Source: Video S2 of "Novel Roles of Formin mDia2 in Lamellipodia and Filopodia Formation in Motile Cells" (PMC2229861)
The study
The authors test what mDia2, a protein that nucleates actin filaments and binds their growing ends, does in protrusion of the cell edge. They reduce it with siRNA or express altered forms, and examine cultured cells by light and electron microscopy. Lamellipodia are sheet-like protrusions of the edge; filopodia are thin, finger-like ones.

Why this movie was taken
It is a further example of a live B16F1 mouse melanoma cell transfected with siRNA against mDia2; cells were generally analysed 2 to 3 days after transfection. It is a single grey-scale panel that appears to be phase contrast, with no fluorescent marker shown. The caption identifies no control cell in the field. The printed clock runs from 00:00 to 04:00, read here as minutes:seconds; 81 frames give about 3 s per frame, matching the interval in the methods for filming lamellipodia (100x objective). No scale bar is shown.

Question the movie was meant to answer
How does the edge of a cell treated with mDia2 siRNA behave over a few minutes, and what protrusions, if any, does it make?

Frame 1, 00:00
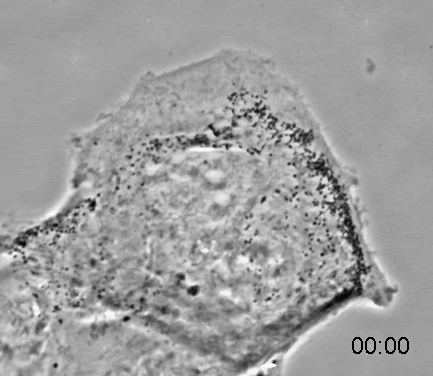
This B16F1 melanoma cell normally crawls by pushing out broad, thin lamellipodia. In these sheets, Arp2/3-branched actin filaments grow against the membrane while the network flows rearward and disassembles, and bundles of long filaments can push out as filopodia. Formins such as mDia2 start unbranched filaments and stay on their growing barbed ends, shielding them from capping. The siRNA should lower mDia2, so the film asks whether the edge can still advance and in what form; how far the protein fell in this particular cell is not shown.

At the start, the cell is spread and attached, with thick cytoplasm around the probable nuclear region. Dark granules, probably melanosomes or other dense organelles, crowd at the border of a thin, mostly granule-free peripheral zone on the free side. That zone is a flat sheet, but one frame cannot say whether it is an active lamellipodium. Its edge is angular, with nearly straight stretches between small corners that carry little tags, and no long filopodia are evident. The flanks curve inward between projecting corners, as expected where contractile tension pulls membrane between adhesions. There is no obvious broad, smooth lamellipodial fan, but only the coming minutes can show whether the edge protrudes, ruffles or stalls.

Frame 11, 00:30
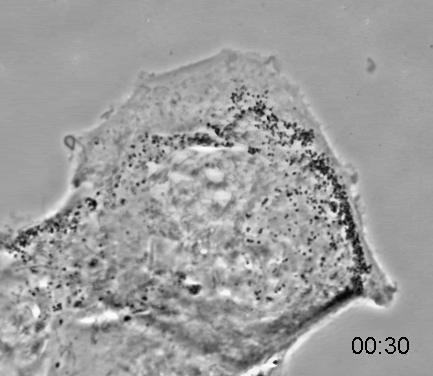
The cell's free edge is not advancing over these 30 seconds. Its straight stretches and corners stay almost exactly where they were, and no sheet or long finger extends from them. B16F1 lamellipodia typically advance micrometres per minute, so steady protrusion should probably have begun to show. Either little actin is assembling against the membrane, or rearward flow and retraction cancel what assembles; phase contrast cannot separate these.

The membrane is active only at small spots. At the corner beside the concave flank, a tag opens by about 00:15 into a small rounded loop with a pale centre, which is still there at 00:30. It could be a bleb, where pressure lifts membrane off the cortex, or a tiny ruffle or thin process curling off the substrate. A tag near the front also becomes denser, perhaps by folding upward.

Inside, granules shift over short distances, so the cytoplasm is still moving, but they remain excluded from the thin periphery.

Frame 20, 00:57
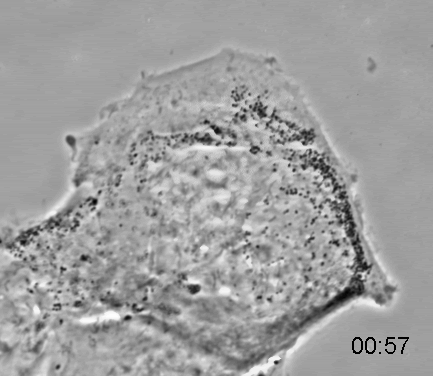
The cell's edge remains stalled through nearly a minute: the straight stretches and corners at the front still hold their positions, and no broad lamellipodium or long filopodium has emerged. The longer stall makes a brief pause between protrusions less likely, though without a control cell it cannot be pinned on mDia2 loss.

Membrane remodelling stays confined to small spots. The loop at the corner beside the concave flank narrows from about 00:42 and by 00:57 is a compact, dense knob on a thin stalk. That fits a thin process or ruffle folding up on itself somewhat better than a bleb, which usually shrinks back into the cortex, though a change in its height could also alter its contrast. The tag at the next corner along now stands up as a tiny spike, and the flank between them shows a faint, small fold or flap, perhaps local actin assembly that fails to spread.

Granules keep shuffling over short distances, so intracellular movement continues while the edge stands still.

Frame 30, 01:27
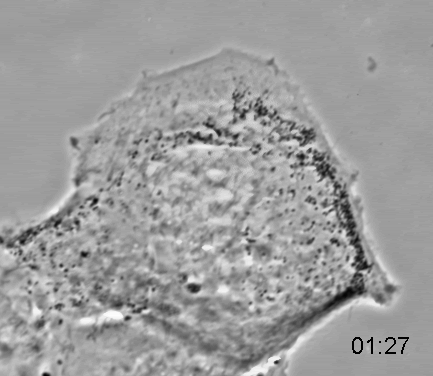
The cell now extends a thin finger from a part of its margin that had been quiet, while its front still does not advance. On the concave rear-side margin, close to the projecting corner of the opposite flank, a dot at the edge lengthens from about 01:06 into a slender process that by 01:27 reaches about a twentieth of the cell's width. Growth outward from a fixed base over some 20 seconds fits a small filopodium pushed out by bundled actin, though a free process tilting into the focal plane would look similar. The siRNA treatment has therefore not abolished every finger-like protrusion in this cell, probably because some mDia2 or another filament elongator remains.

Elsewhere the cell is losing a structure. The stalked knob at the corner beside the concave flank slims from about 01:11, and by 01:27 it is a smaller tag drawn close against the corner. The cell is probably pulling this membrane back in as its actin disassembles or is dragged rearward, though a change in height could add to the shrinkage. Such slow withdrawal does not separate a folded process from a bleb, so my earlier preference stays tentative.

The small flap on the neighbouring flank thins to a faint line without becoming a sheet, and the tag at the far front corner looks more like a short spike. Granules continue to shuffle around the nuclear region, with no net move into the thin periphery.

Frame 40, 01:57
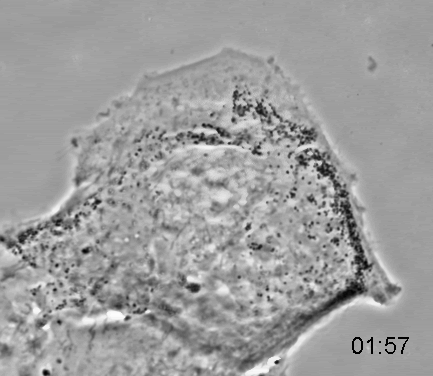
The cell extends fine fingers at one corner while its front stays stalled: the straight stretches have not advanced, and no lamellipodial sheet has formed. Outside the corner beside the concave flank, a hair-thin process appears at about 01:42 with a slightly denser tip, and a second lies beside it by 01:54. The first changes angle within a few seconds, which argues against a retraction fibre glued along its length to the substrate. They may be small, poorly attached filopodia, but processes already present could have swung into the focal plane. The finger on the rear concave margin meanwhile tilts towards the edge and fades.

The cell is also losing or reshaping its small tags. The spike at the corner between the flank and the front flattens into the edge by 01:57, the spike at the far front corner rounds into a small knob, and the thin fold along the flank breaks up into a few low bumps. These short processes are probably being withdrawn or folded, with too little sustained actin assembly to extend them.

A broad, blurred trace of a longer process hangs outside the far front corner by about 01:54, as if one stands above or below the focal plane. Granules regroup locally near the nucleus, so organelle movement continues behind the stalled edge.

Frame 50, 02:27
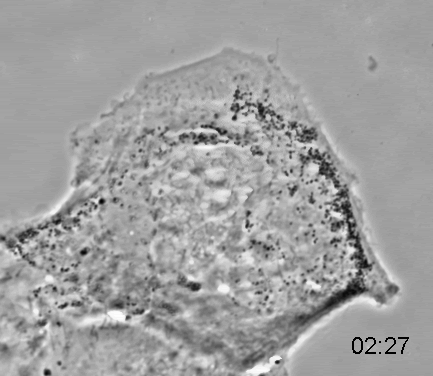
The cell now shows its longest finger-like process, while the sheet edge around it stays stalled. A very thin thread stands on a small dark spot at the margin just beside the knob of the far front corner. The blurred trace seen there before sharpens by 02:06 into a line about a tenth of the cell's width long. It then swings more upright by about 02:18 and stays to 02:27 without clearly lengthening. Actin bundles growing at their tips make filopodia, but no tip growth is visible here: the process was probably already extended and tilted into focus. Its swing suggests that it is not attached along its length. mDia2 siRNA treatment has not excluded thin processes in this cell, since residual mDia2 or other actin assemblers could suffice.

The knob beside the thread opens into a small curl. The fingers outside the corner beside the concave flank are gone soon after 02:00. A pale arched fold appears by that corner's dense tag by about 02:12, and both fade by 02:27. Within the thin sheet near the concave flank, parallel dark bands with granules lined up beside them are now plain; they could be contractile actin bundles, though a focus change may have revealed them. Small pale, rounded areas sharpen over the probable nucleus and may be vacuoles or nuclear features.

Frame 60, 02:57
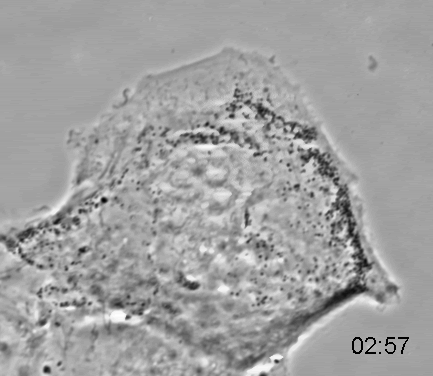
The cell keeps remodelling small processes while its front stays put. The thread at the far front corner stands until 02:33 and is gone by 02:36. A loss this abrupt, with little shortening beforehand, fits a free process swinging out of focus or collapsing better than steady withdrawal of an actin bundle. From about 02:54 a faint thread appears again from nearly the same spot on the margin, now leaning towards the opposite flank; it may be the same process in a new direction. The knob beside it shrinks to a short, dense spike.

On the flank between the two corners on the other side, one of the low bumps becomes a small rounded knob by about 02:42 to 02:48, then by 02:57 a curled hook standing off the edge. Its curl suggests a narrow process or ruffle that is poorly anchored to the substrate. The cell can therefore still make local protrusions, probably by local actin assembly, but this one does not spread into a sheet. The corner beside the concave flank regains a ragged, looped tag, and the projecting corner at the end of the opposite flank puts out a small hook from about 02:36 and a faint arc by 02:57.

Inside, granules disperse and regroup around the nuclear region, and the thin periphery stays mostly granule-free.

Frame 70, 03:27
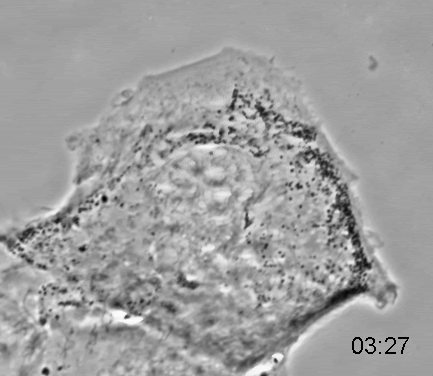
The cell holds out a thin finger beside its far front corner and goes on folding small bits of membrane, while its front stays stalled. The thread sharpens by about 03:03 to roughly a fourteenth of the cell's width, with a slightly denser tip, and is still there at 03:27. It sweeps towards the opposite flank while its visible length hardly changes, so it looks like a loosely attached filopodium or other free process rather than one growing at its tip. The cell can thus keep a finger extended for at least half a minute without any neighbouring sheet advancing.

On the flank beside the front, the curled hook closes into a loop from about 03:12, and by 03:27 it lies against the edge as a small flattened oval. It is probably a narrow ruffle or bent process folding back, since it does not broaden into a lamellipodium. The opposite flank, where small tags had changed shape before, raises a new loop from about 03:00. At the projecting corner below it, the arc closes into a ring by 03:27 beside a short bent finger. Local membrane remodelling therefore occurs on several sides of the cell, perhaps through brief actin assembly with poor adhesion, though small blebs remain possible.

Granules regroup locally. The probable nuclear outline is now clearer, with the pale rounded areas lying within or over it.

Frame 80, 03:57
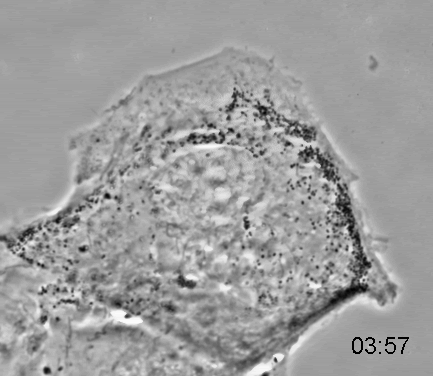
The cell is taking back most of its small folds and fingers, and its front has not advanced in nearly four minutes. The thread near the far front corner fades after about 03:36, leaving only a short, faint remnant just off the margin. The membrane next to it, towards the opposite flank, rises into a small dark curled fold that lasts to 03:57. The flattened loop on the other flank condenses into a dark knob by about 03:42, then merges into the edge as a thin, beaded dark line by 03:57; it was a short-lived fold, probably a narrow ruffle or bent process, and left no lasting protrusion. Another hair-thin process stands off this flank from about 03:45 and changes angle before 03:57.

The looped tag at the neighbouring corner shrinks to a stub, and the ring at the tip of the projecting corner collapses into a ragged end. On the opposite flank, the loop widens by about 03:36 into a small flap whose upper border thickens into a short, straight process pointing outward. A faint outline still lies beside it, which favours a fold seen partly edge-on over a lone filopodium.

Actin assembly probably still supports small, brief protrusions without sustaining a lamellipodium. This fits a need for mDia2, but one cell without a control in the field cannot establish it.

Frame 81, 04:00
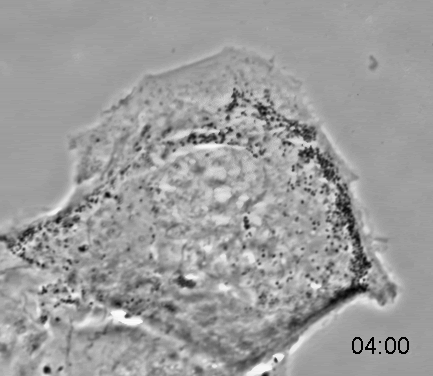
The cell's margin hardly changes in these last three seconds. The front keeps its straight stretches, the short process on the opposite flank stays in place with its faint outline beside it, and the projecting corner below it keeps its ragged end. Only the hair-thin process on the flank beside the front is no longer visible, too fast to tell withdrawal from tilting out of focus. Granules shift slightly, by short individual steps within their existing clusters, so the cytoplasm is still moving behind the stalled edge.

Over the full four minutes, this cell made small, brief folds and several thin, mobile fingers but no advancing lamellipodium. Its front held its place to within about a hundredth of the cell's width, apart from a similarly slight drawing-in next to the far front corner. That is consistent with too little sustained actin assembly at the membrane after mDia2 knockdown, but phase contrast shows neither filaments nor mDia2 level. A naturally quiescent cell, or assembly balanced by rearward flow, could look similar.

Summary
B16F1 cells crawl when actin filaments grow against the membrane faster than the network flows rearward, and adhesions hold the new sheet down. In this mDia2 siRNA-treated cell, the spread periphery persisted but did not advance: from 00:00 to 04:00 the straight front held its place to within about a hundredth of the cell's width, and the edge next to the far front corner drew in by about as little. The margin instead made small, brief folds and thin, mobile fingers. A loop at the corner beside the concave flank appeared by about 00:15, became a stalked knob by 00:57 and shrank by 01:27. A thin finger lengthened from the rear concave margin between about 01:06 and 01:27, and one, then two, stood off the corner beside the concave flank from about 01:42 to 02:00. A longer thread stood beside the far front corner, sharp from 02:06 to 02:33, and one from nearly the same spot was visible from about 02:54 to 03:36. A knob on the flank near the front curled into a hook by 02:57, closed into a loop by 03:27 and merged into the edge by 03:57. The opposite flank formed a loop from about 03:00, which became a small flap with a thickened border. Granules kept shuffling, so the cytoplasm stayed active. Local actin assembly probably drove some of these structures without sustaining a lamellipodium.

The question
The movie answers the descriptive question clearly for this one cell. Over four minutes its edge is stalled, as comparing 00:00, 00:57, 02:27 and 04:00 shows. It makes no advancing lamellipodium, only small knobs, loops and possible narrow ruffles (00:57, 03:27) and several hair-thin processes that may be filopodia (01:27, 01:54, 02:27, 03:12). The movie only partly addresses what mDia2 does. The study's companion film (Video S1) supplies a control: there an untransfected cell's sheet pushes forward at one site and fluctuates at another within 95 s, while the siRNA-treated neighbour's body edge barely moves. The stall here fits that contrast and a need for mDia2 in sustained protrusion. However, this movie shows no control cell, protein level or actin signal, and some untreated cells may also be quiescent over minutes. Other formins also matter: FMNL2 and FMNL3 contribute to lamellipodium protrusion speed in B16-F1 cells (PMC5364437), so residual protrusions need not depend on leftover mDia2.

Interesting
First, small processes repeatedly rise and fold at corners and flanks while the neighbouring edge stays fixed. The corners may be adhesion sites where membrane and residual actin assembly meet. I am fairly sure of the pattern, unsure of the cause. Imaging paxillin and actin together, with mDia2 re-expression, would test it.

Second, the fingers swing and several processes curl or close into loops (00:57, 03:27). The long thread was already near full length when it came into focus, so only the finger on the rear margin visibly lengthened. They may lack substrate attachment or stiff actin bundles, although blebs and focus shifts remain possible. My confidence is high for the swinging, low for the cause. Interference reflection, fascin or VASP labelling and z-stacks would help.

Third, granules move only locally, crowd along one flank and stay mostly out of the thin front throughout. If they are melanosomes, motors or actin tethers may confine them, or the sheet may simply be too thin. I am confident of the distribution only. Tracking them beside labelled microtubules, in control and knockdown cells with and without nocodazole, would distinguish these.

